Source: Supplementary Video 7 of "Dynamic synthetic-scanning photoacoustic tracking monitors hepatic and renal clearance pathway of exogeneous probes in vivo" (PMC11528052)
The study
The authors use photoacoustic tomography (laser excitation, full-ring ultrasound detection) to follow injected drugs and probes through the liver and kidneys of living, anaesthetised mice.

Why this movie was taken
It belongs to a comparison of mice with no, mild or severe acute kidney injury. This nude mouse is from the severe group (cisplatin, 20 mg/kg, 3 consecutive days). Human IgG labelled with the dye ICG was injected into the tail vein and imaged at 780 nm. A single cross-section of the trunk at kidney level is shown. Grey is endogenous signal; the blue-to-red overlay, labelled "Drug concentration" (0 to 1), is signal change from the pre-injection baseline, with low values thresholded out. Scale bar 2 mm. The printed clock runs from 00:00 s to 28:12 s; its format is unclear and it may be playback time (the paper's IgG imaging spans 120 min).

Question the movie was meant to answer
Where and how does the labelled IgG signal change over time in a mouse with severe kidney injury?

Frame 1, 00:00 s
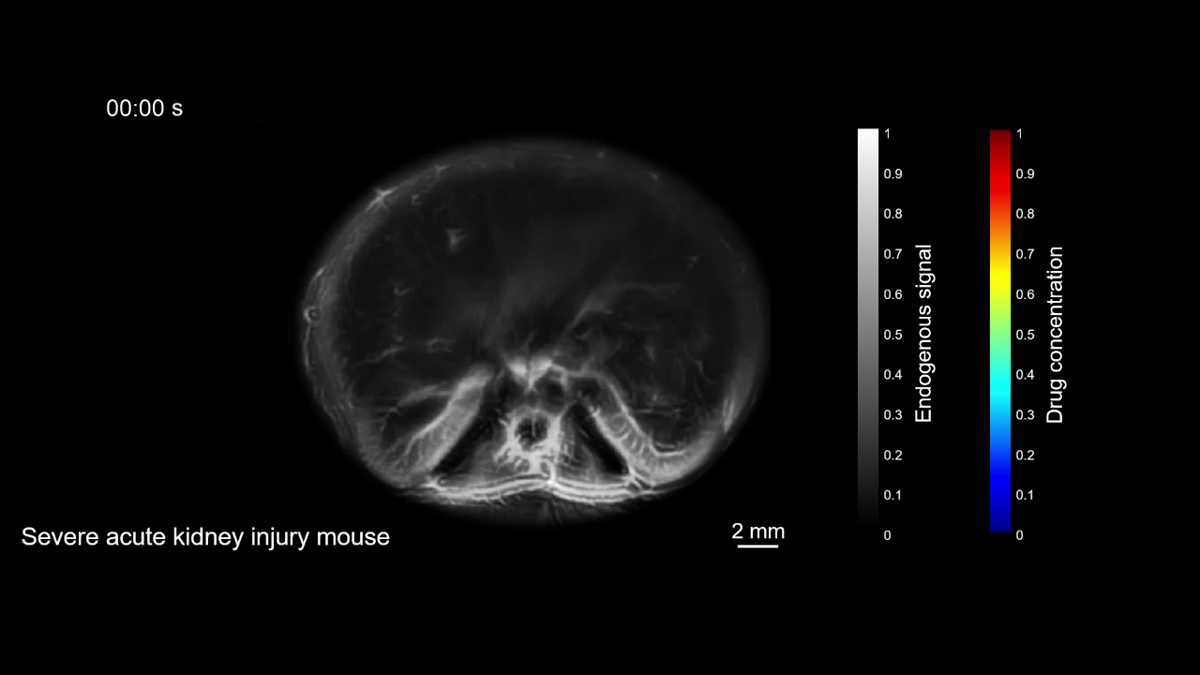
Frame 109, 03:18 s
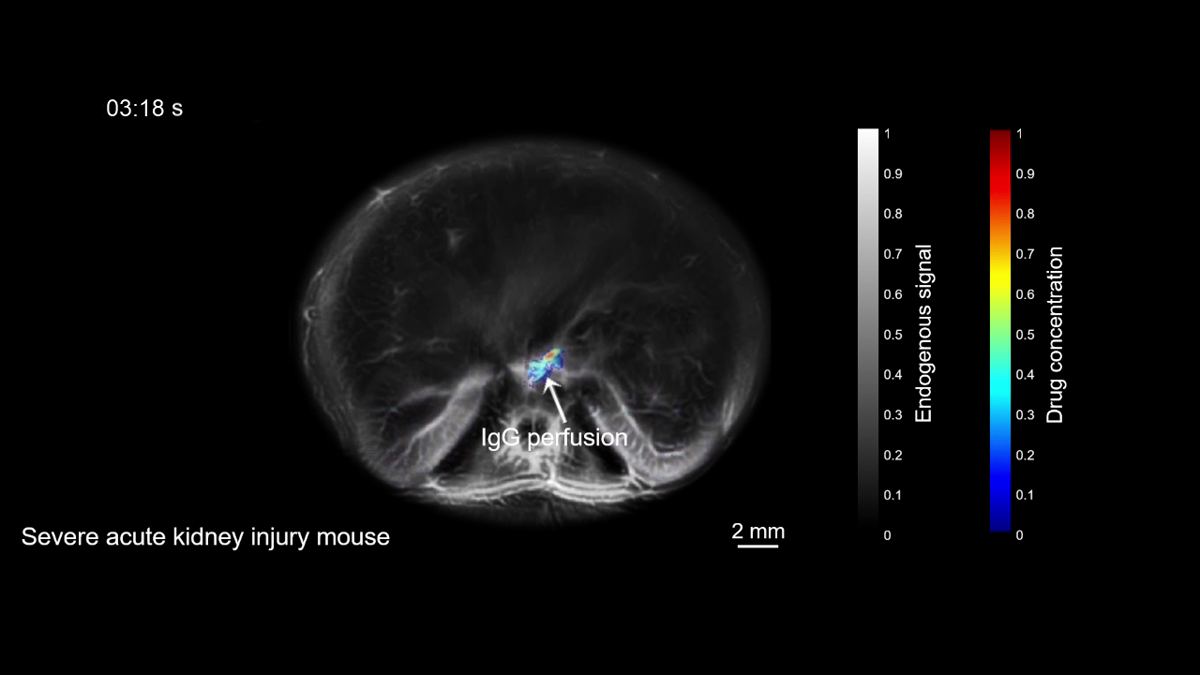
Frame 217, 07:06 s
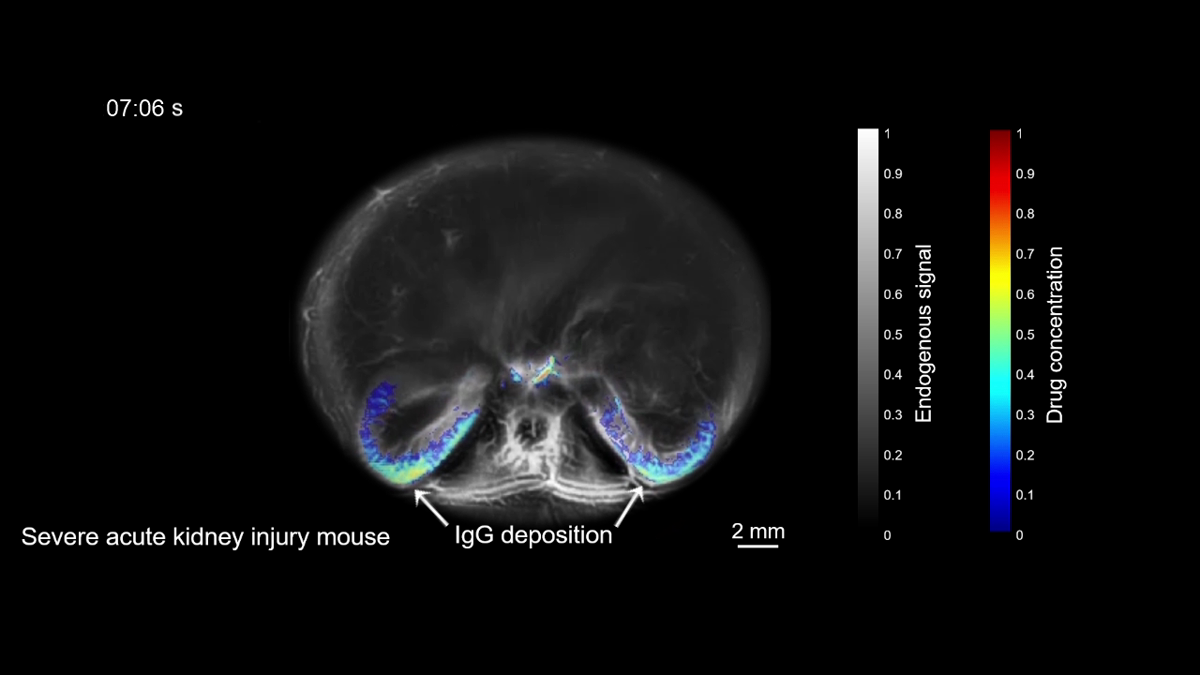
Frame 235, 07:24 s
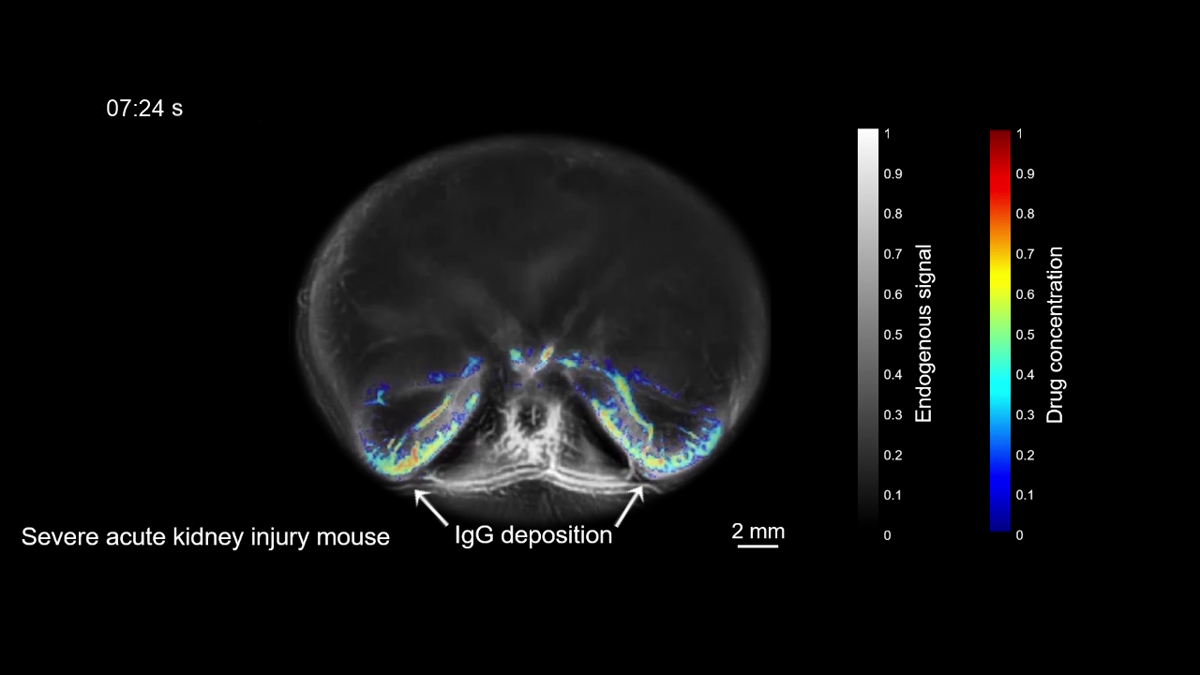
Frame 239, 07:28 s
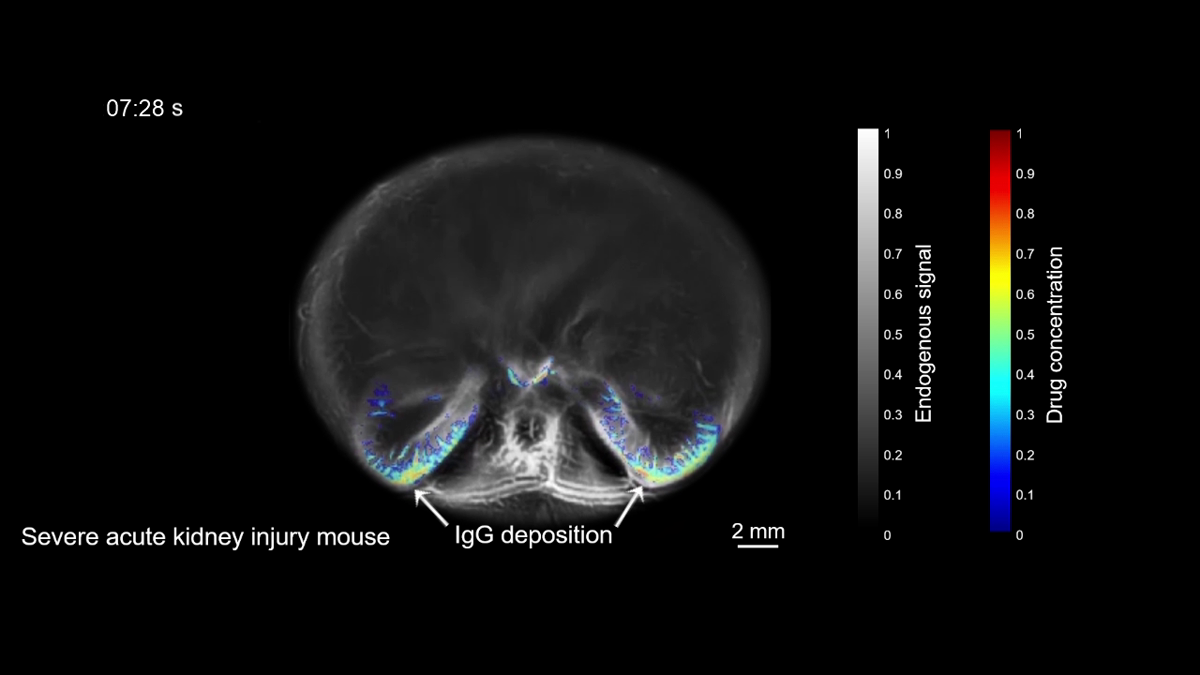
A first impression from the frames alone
Two midline vessels may label in sequence, the second close to cortical filling: possible venous, then arterial, passage. Seen: at 03:18-04:00 the overlay sits almost entirely in one midline patch. By 05:20 a separate weak patch appears over its neighbour across the midline. At 06:14 that second patch is clearer and the cortical rims are filling. The earlier notes treated the great-vessel signal as one and later explained its V shape partly by motion. Established: blood from the tail vein goes up the vena cava, through heart and lungs, and only then enters the aorta and renal arteries. Inference: the first vessel could be the vena cava and the second the aorta, with a lag of roughly 2-3 clock seconds being cardiopulmonary transit. That would explain why the cortex fills so long after the first patch, and would support the early rim as first-pass labelled blood. The lag depends on the unproven clock and on a threshold.

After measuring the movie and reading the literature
Second midline vessel signal is probably a display effect
A faint second patch does become steady beside the main vessel signal at about the time the kidneys colour, but it flickers on earlier and the vessel beneath it does not stay brighter, so it does not show blood passing from vein to artery.

What could not be tested comes first. There is no Doppler, pulsatility, oxygenation, timestamp or unthresholded raw image, and my attempt to measure movement of the second vessel failed. Vessel identity, real time and cause are therefore inference.

Blood from a tail vein climbs the vena cava, crosses heart and lungs, and only then reaches the aorta and kidneys. The first reader asked whether two midline vessels light in that order. In this one mouse, the evidence does not support it.

The displayed pattern is partly real. One midline patch dominates frames 103-163. A small patch over its left neighbour flickers at 169-185 (strong in 3 of 6 resting images) and is steady at 197-221 (9 of 9), when the cortex is already colouring. By eye, the normal mouse in Video 6 shows a similar order (1 of 1), so it is not specific to kidney injury.

The second vessel was not uncoloured before. At frame 91, a resting image, it carried 583 coloured pixels against about 250 in the first, with both kidneys coloured.

The colour is a poor clock of arrival. The one large breath before injection changes thousands of dorsal pixels with no overlay; an equal breath afterwards paints vessels and kidneys. Between frames 255 and 257 vessel colour vanishes over a bar that stays bright, while cortical colours jump. The paper thresholds at 20% of maximum. I infer that a strong vessel sets the scale, and weaker structures surface as it fades.

Grey signal normalised to dorsal tissue is fairer, though colour and the arrow contaminate it. The first vessel rises by up to 40%. The second is below baseline in 15 of 15 resting images at 103-155 and 16 of 16 at 245-299. Against my reading, it exceeds two baseline SD in 5 of 13 images at 161-205, so a brief weak passage is not excluded. Its later difference map has positive and negative parts, suiting a change of edge or shape.

In other mice the paper labels the similarly placed first patch abdominal aorta and the left vessel vena cava. Carrying that over is inference, and its side labels are doubtful.

Time is unresolved: about 285 images over 120 min would make the lag many minutes, but breaths that fall and recover over consecutive images suggest shorter intervals. No lag should be quoted.

A display and edge effect is most likely (about 70%). Vein-then-artery passage is unlikely (about 4%); aorta then venous return is likelier (about 11%) and would be ordinary. Nothing new is established beyond the caution.

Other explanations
A. Vena cava first, then aorta, with cardiopulmonary lag: about 4%. For: tail-vein route (established), displayed order. Against: frame 91 (1 image), persistence of first signal, AA label on the similarly placed patch in Video 4, second vessel below baseline in most resting images. Its required tests (vessel identity, time base) could not be run.
B. Aorta first, then weak venous return: about 11%. For: paper's AA/IVC positions and 'IVC reflux' panel; repeat in Video 6; +7 to +11% in 5 of 13 images. Against: alternate-image flicker, edge-only colour, later fall in 16 of 16 images, unproven orientation.
C. Both vessels labelled throughout with different visibility (threshold, optics): about 10%; not separable from the main explanation without raw data.
D. Breathing alone: explains breath images (97, 133, 187, 235), not the 9 of 9 resting images at 197-221. Under 5%.
E. Clock (bears on A and B): uniform sampling of 120 min over 285 images would be about 25 s each, making the lag many minutes. But all 19 respiratory dips found last more than one image and those printed recover over about three, suggesting short intervals within stretches. Neither is proven.

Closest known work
Nearest opened: PMC11528052 (source). Same: system, kidney-level slice, AA perfusion then kidney uptake; IVC reflux later in the liver slice. Differs: A1094, no IgG vessel timing.
Nearest other paper opened (passages only): PMC12627095, 3D photoacoustic tracking of A1094 from the tail vein; heart peaks about 120 s, iliac artery about 145 s. Same: circulatory order of signal. Differs: probe, 90 s infusion, no vena cava/aorta comparison in the passages read.
Not opened, abstract openings only: PMC3266258 (fast MSOT of dye kinetics in mouse vessels, kidneys, liver), PMC7250811 (MSOT renal clearance of IRDye 800), PMC4486932 (optoacoustic mouse heart perfusion).
What is left as new: nothing established. Vein, heart-lung, artery order is textbook physiology; the remainder is a caution about reading this overlay.

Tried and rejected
Coloured-pixel counts alone (overlay gated). Raw grey without normalising (abdomen varies by tens of percent). 'Patch follows overall brightness': frames 91, 127, 157 have similar abdomen brightness (21.2-21.5) but 583, 22, 33 second-area pixels, so rejected. Clock as proven real time, or as proven uniform sampling of 120 min. Splice scores peaked near 100, 133, 190, 208, 223, several next to breaths; not used as proof. Failed: Video 6 pixel counts, its difference maps and sub-pixel registration of the second vessel (software error); one memory failure. Corrected from my first version: the second patch is not steady from 169; it flickers until 185.

